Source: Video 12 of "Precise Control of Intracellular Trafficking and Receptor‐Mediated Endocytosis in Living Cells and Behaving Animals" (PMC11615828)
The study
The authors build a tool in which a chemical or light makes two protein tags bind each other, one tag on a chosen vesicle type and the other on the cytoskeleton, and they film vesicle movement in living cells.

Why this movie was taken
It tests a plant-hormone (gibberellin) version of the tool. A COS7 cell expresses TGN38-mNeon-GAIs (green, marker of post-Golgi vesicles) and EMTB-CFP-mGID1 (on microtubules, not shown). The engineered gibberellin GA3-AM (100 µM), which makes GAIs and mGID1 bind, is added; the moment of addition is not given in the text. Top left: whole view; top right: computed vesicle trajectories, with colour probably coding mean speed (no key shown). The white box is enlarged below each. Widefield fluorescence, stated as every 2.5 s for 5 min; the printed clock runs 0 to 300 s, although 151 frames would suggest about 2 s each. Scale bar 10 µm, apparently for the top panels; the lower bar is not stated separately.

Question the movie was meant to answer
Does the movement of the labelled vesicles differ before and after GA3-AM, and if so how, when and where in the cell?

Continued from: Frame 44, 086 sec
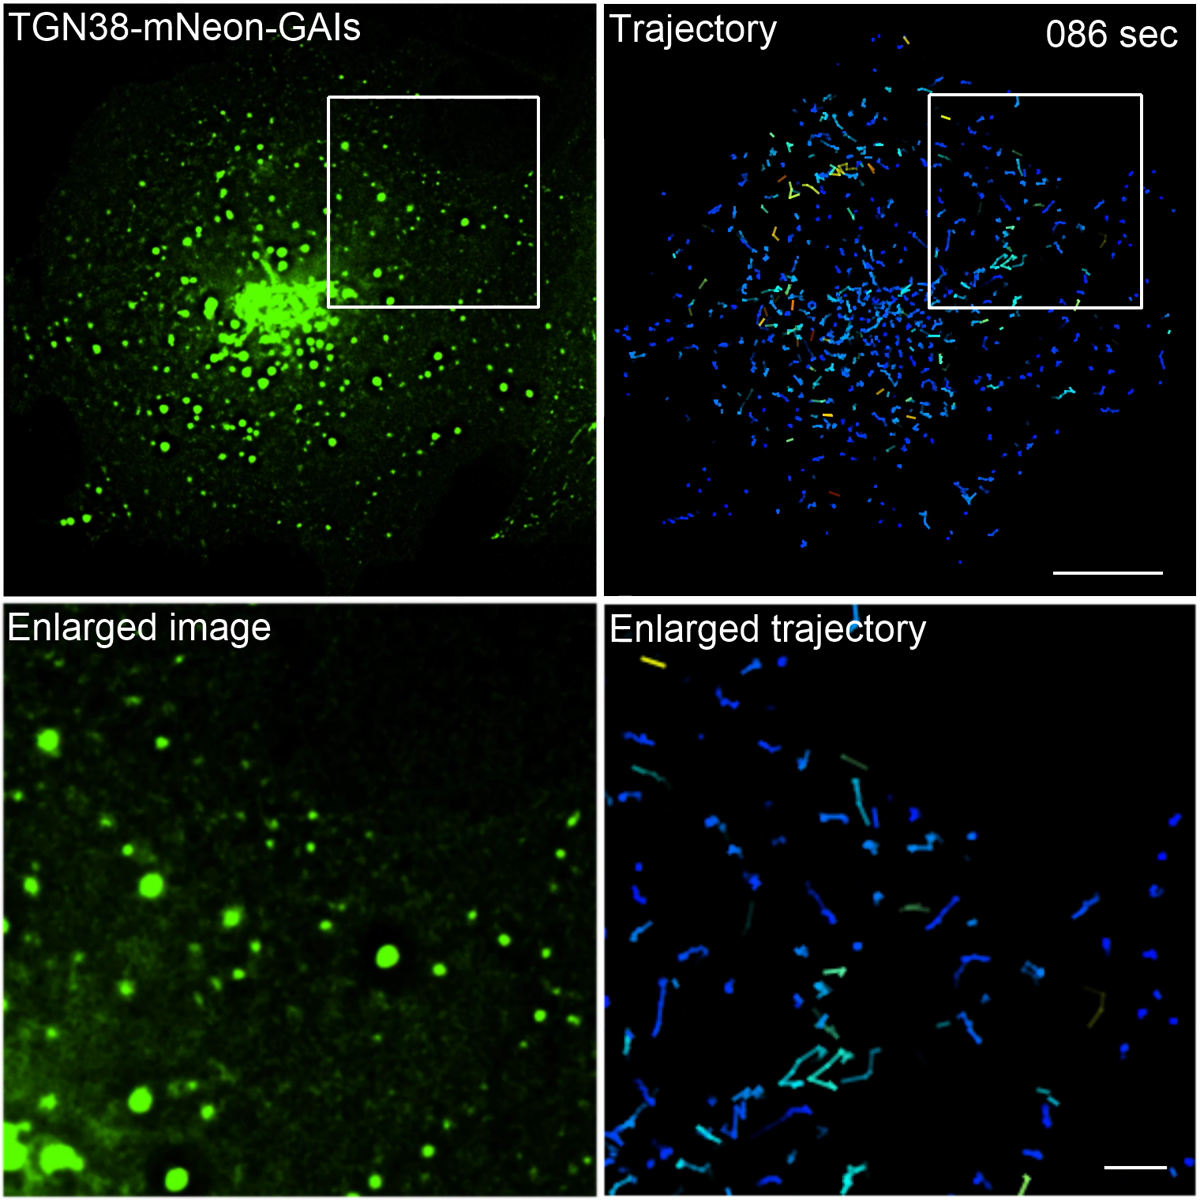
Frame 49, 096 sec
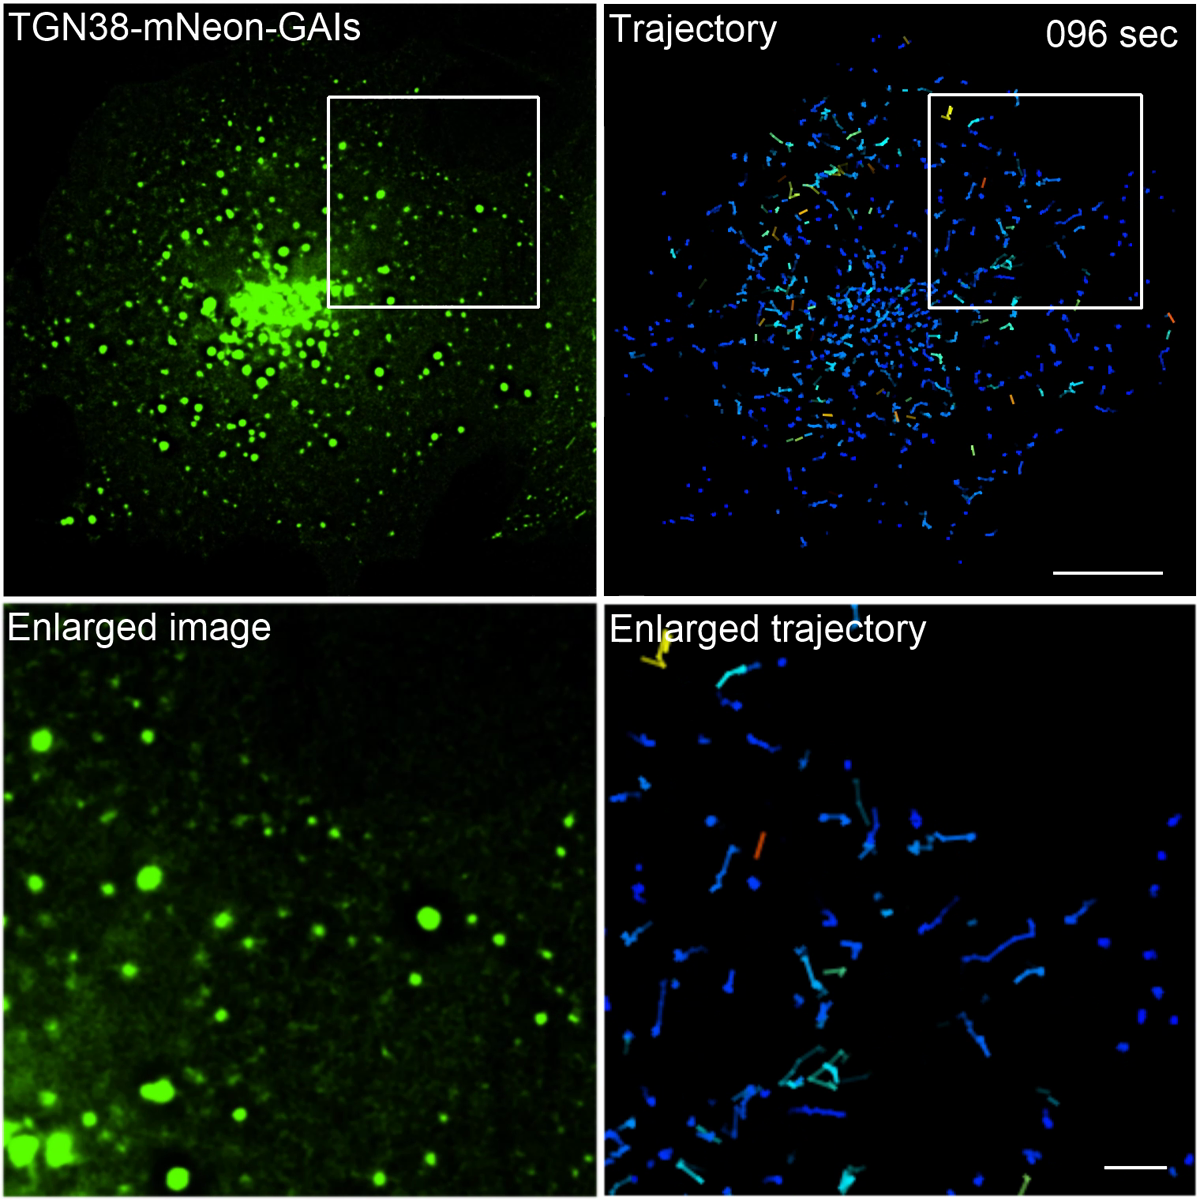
Motors still drive carriers both ways, and the large outer vesicle now makes its fastest sustained move so far. It goes outward about 1.8 µm in 10 s, at roughly 0.25 µm/s until 92 s, then slows to less than half that and turns slightly. Long creeping followed by a run fits kinesin gaining the upper hand, and is hard to square with a firm GAIs–mGID1 tether on this vesicle. As its run ends, its small neighbour, still until 90 s, moves inward by about 0.8 µm.

Elsewhere a small carrier runs inward about 1.5 µm in 4 s and stops, while one nearer the margin waits until 92 s, then steps outward about 0.8 µm in 2 s. Staggered timing again argues against a shared brake.

The compact body seen at 86 s near the centre becomes two-lobed by 90 s and stays so. This weakens my fusion suggestion: the two vesicles were probably stacked, though a newly arrived one could look the same.

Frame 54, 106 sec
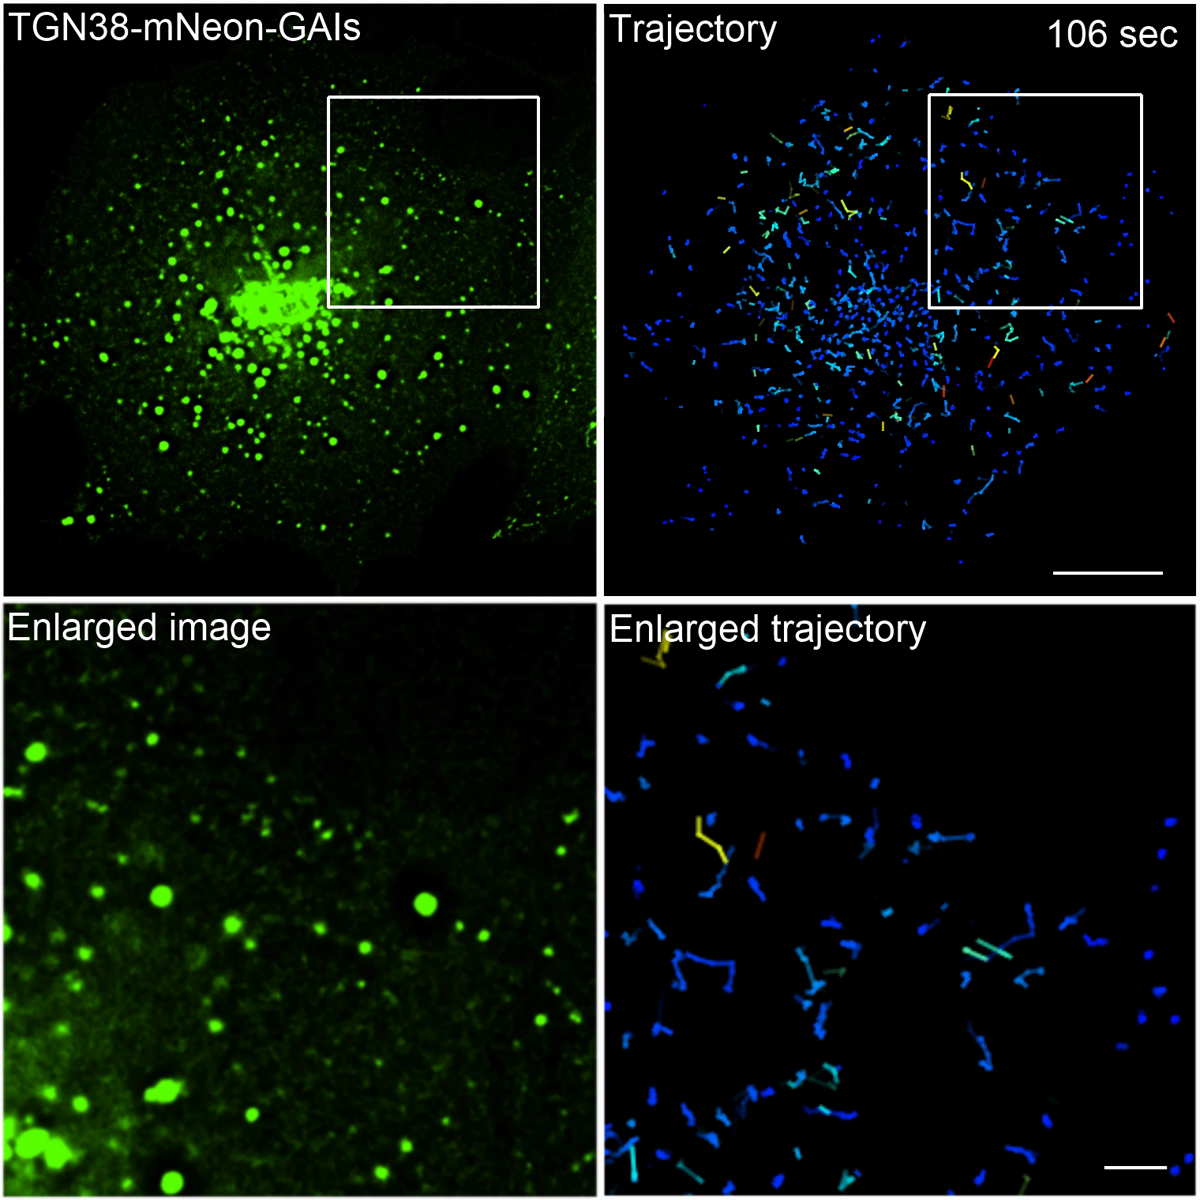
Motors still start individual carriers, but the large outer vesicle has now lost its drive. It creeps only about 0.5 µm outward, mostly by 100 s, and is nearly still afterwards. This could be an ordinary pause, as its earlier stall was, or early GAIs–mGID1 tethering.

The medium vesicle beside it stays put until 100 s, then moves obliquely inward about 1.5 µm in 2 s (roughly 0.8 µm/s), slows and stops by 104 s. A smaller carrier nearer the centre also starts inward after 100 s, covering about 1.4 µm with shrinking steps. Both fit brief dynein-driven runs, so the stalled vesicle does not reflect a general brake.

By 102–106 s more small puncta are distinct in a loose line along the thin margin, longer than the row at 66 s. They may share microtubules, perhaps with some capture, but a slight focus change could also reveal them; whether the row persists is the better test.

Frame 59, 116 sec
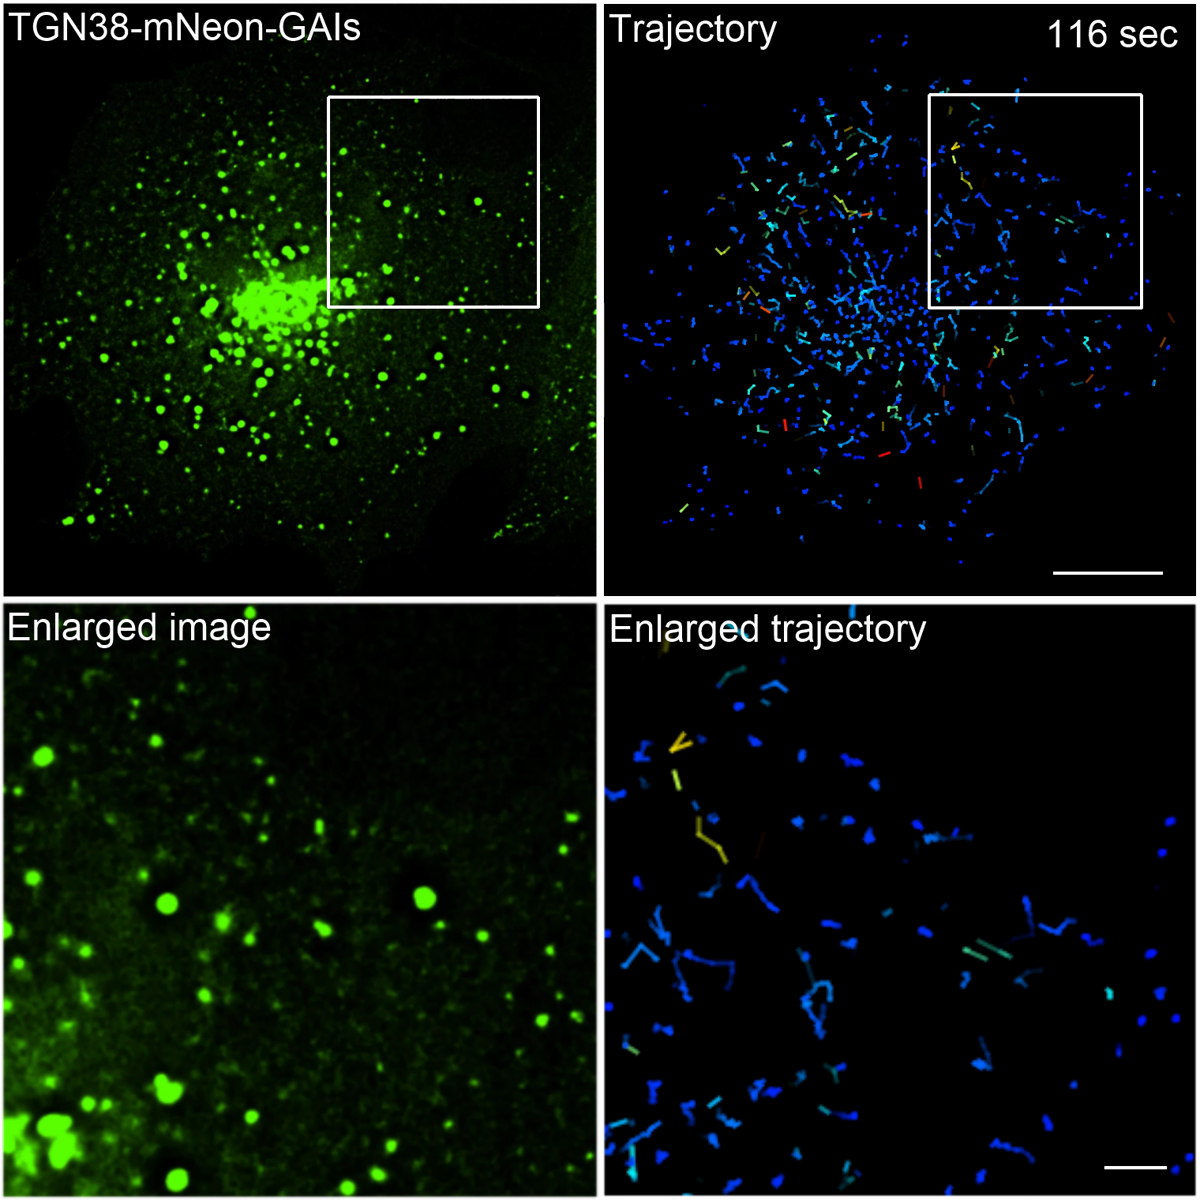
Motors still pull individual carriers inward, so a cell-wide GAIs–mGID1 brake is still not evident, although several carriers in the enlarged region are now at rest. The medium vesicle that had stopped by 104 s runs again, covering roughly 1.5 µm inward by 108 s (about 0.7 µm/s). It meets a small punctum, and the two remain together as one elongated body through 116 s. Docking or early fusion is possible, but so is overlap.

Closer to the centre, another carrier appears to travel about 3.5 µm inward in uneven steps and settles by 114 s, probably under dynein. A third shifts about 1 µm sideways, mainly at 108–112 s, then stops. The large outer vesicle has barely moved since 100 s, which fits either a long pause or tethering.

The margin row thins: some puncta remain, others fade, and two converge by 116 s. It therefore gives no support for spreading microtubule capture. Fast tracks newly appear elsewhere in the cell.

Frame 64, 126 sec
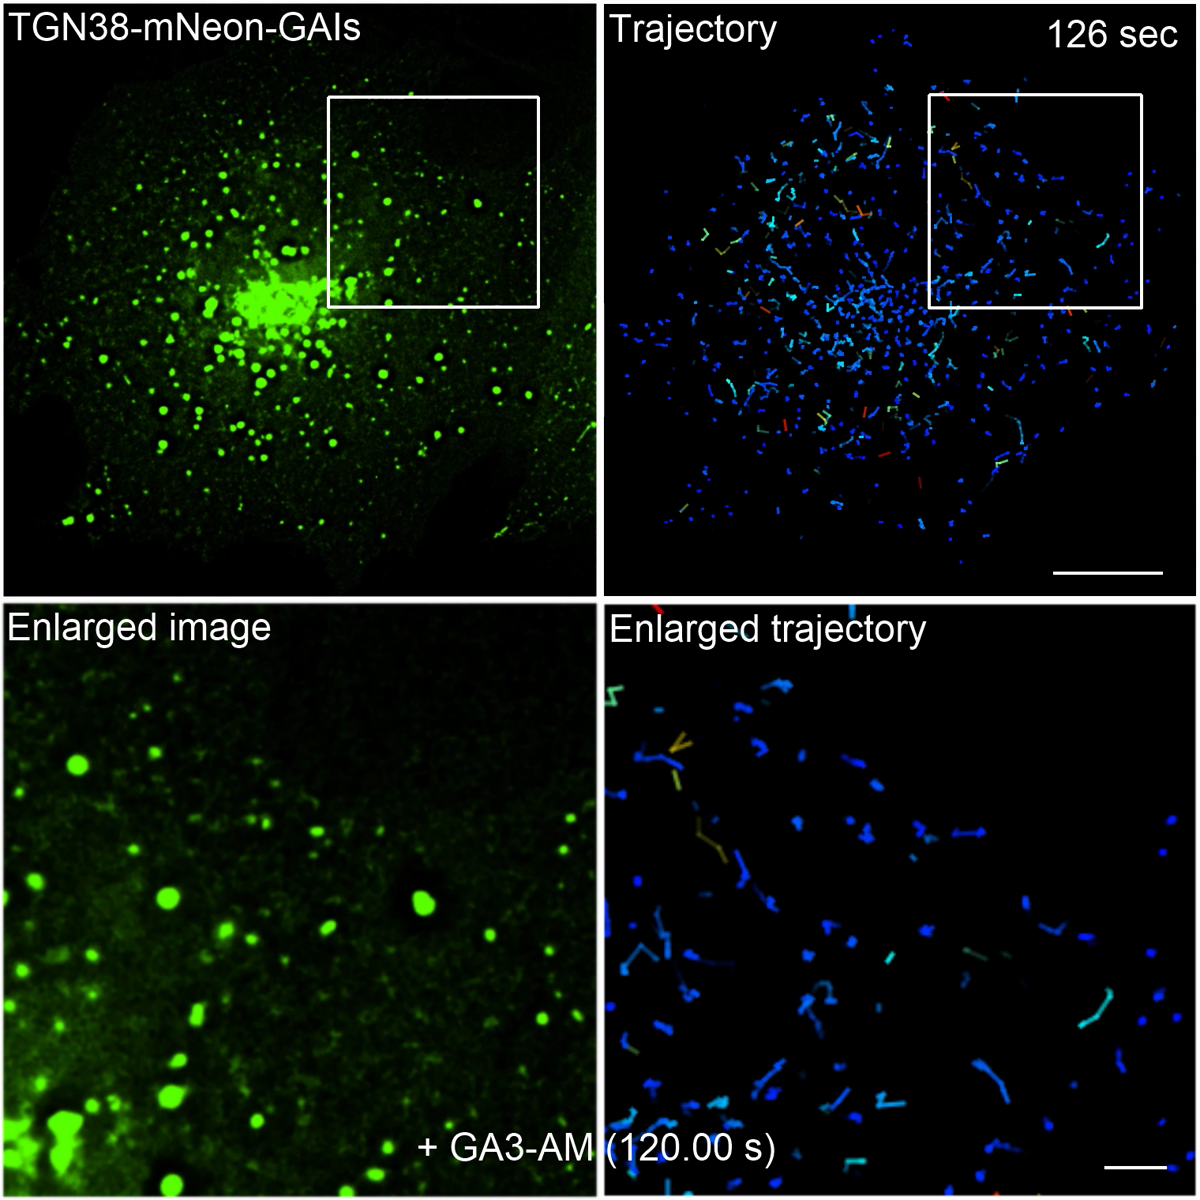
GA3-AM goes on at 120 s according to the on-screen mark, so everything before this is drug-free baseline. The pauses and stalls I had considered as possible tethering, including the large outer vesicle's rest since 100 s, were therefore ordinary behaviour of these carriers.

In the first 6 s after addition, motors still move individual carriers. A medium vesicle, still at 120–122 s, steps about 0.5 µm inward by 124 s, and a small punctum that had barely moved steps roughly 0.8 µm outward after 124 s. The two-lobed body near the centre resolves into a large vesicle and a smaller one moving outward, supporting stacking or docking over fusion.

A large vesicle farther out slows over these 10 s, but most of its 1.1 µm move, which runs sideways to the cell's radius, and much of its deceleration precede addition. Little effect is expected yet: GA3-AM must enter, be cleaved by esterases and build enough GAIs–mGID1 bonds to resist motors. No filament-like rows have appeared.

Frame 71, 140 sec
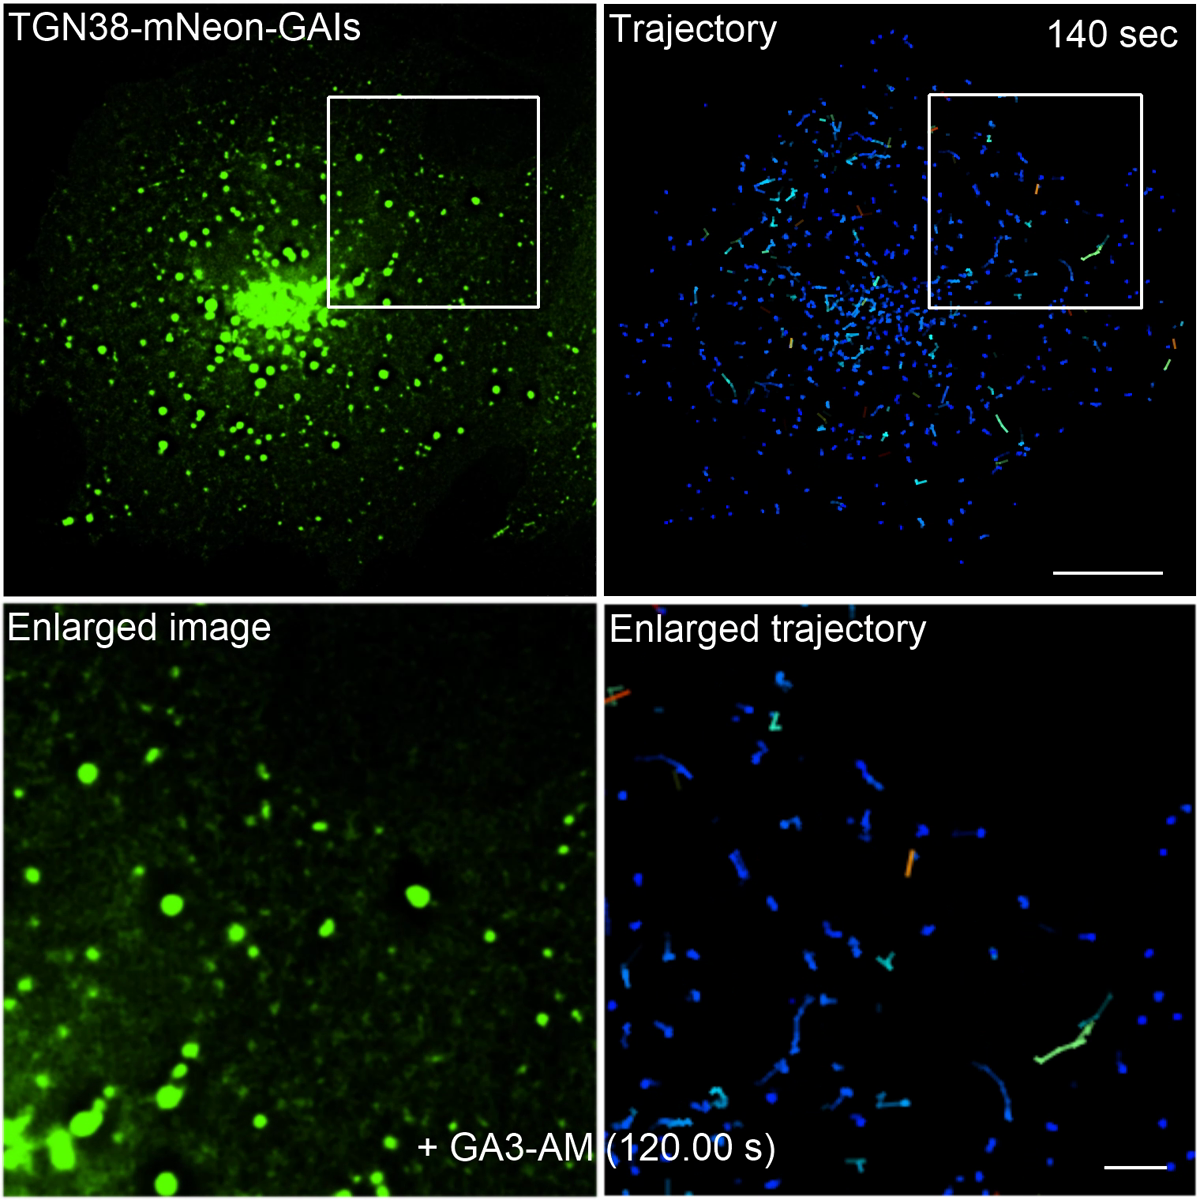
Within 20 s of GA3-AM addition, transport slows across the whole cell, the first sign of GAIs–mGID1 bonds holding vesicles against their motors. Followed in both the inner and outer cytoplasm, the typical carrier moves about 0.1 µm in the 10 s from 130 s, against about 0.2 µm before the drug, and the share covering more than 1 µm drops from 3–4% to about 1%. Long, fast trajectories thin out to match.

The finest membrane changes too. Faint signal between the vesicles, which had been reshuffling within seconds, begins to stay in place, and by 140 s a few dim puncta in the outer cytoplasm across the cell centre from the enlarged region lie along a short line. Capture along a microtubule would look like this, although microtubules are not shown.

Some motors still win. A medium vesicle in the inner cytoplasm creeps about 1.1 µm inward until roughly 136 s, then nearly stops beside a small punctum and a large vesicle. A large vesicle beside the crowded centre shifts about 0.8 µm outward, and a faint carrier toward the periphery runs about 2 µm inward, probably under dynein. Most large vesicles stay dispersed.

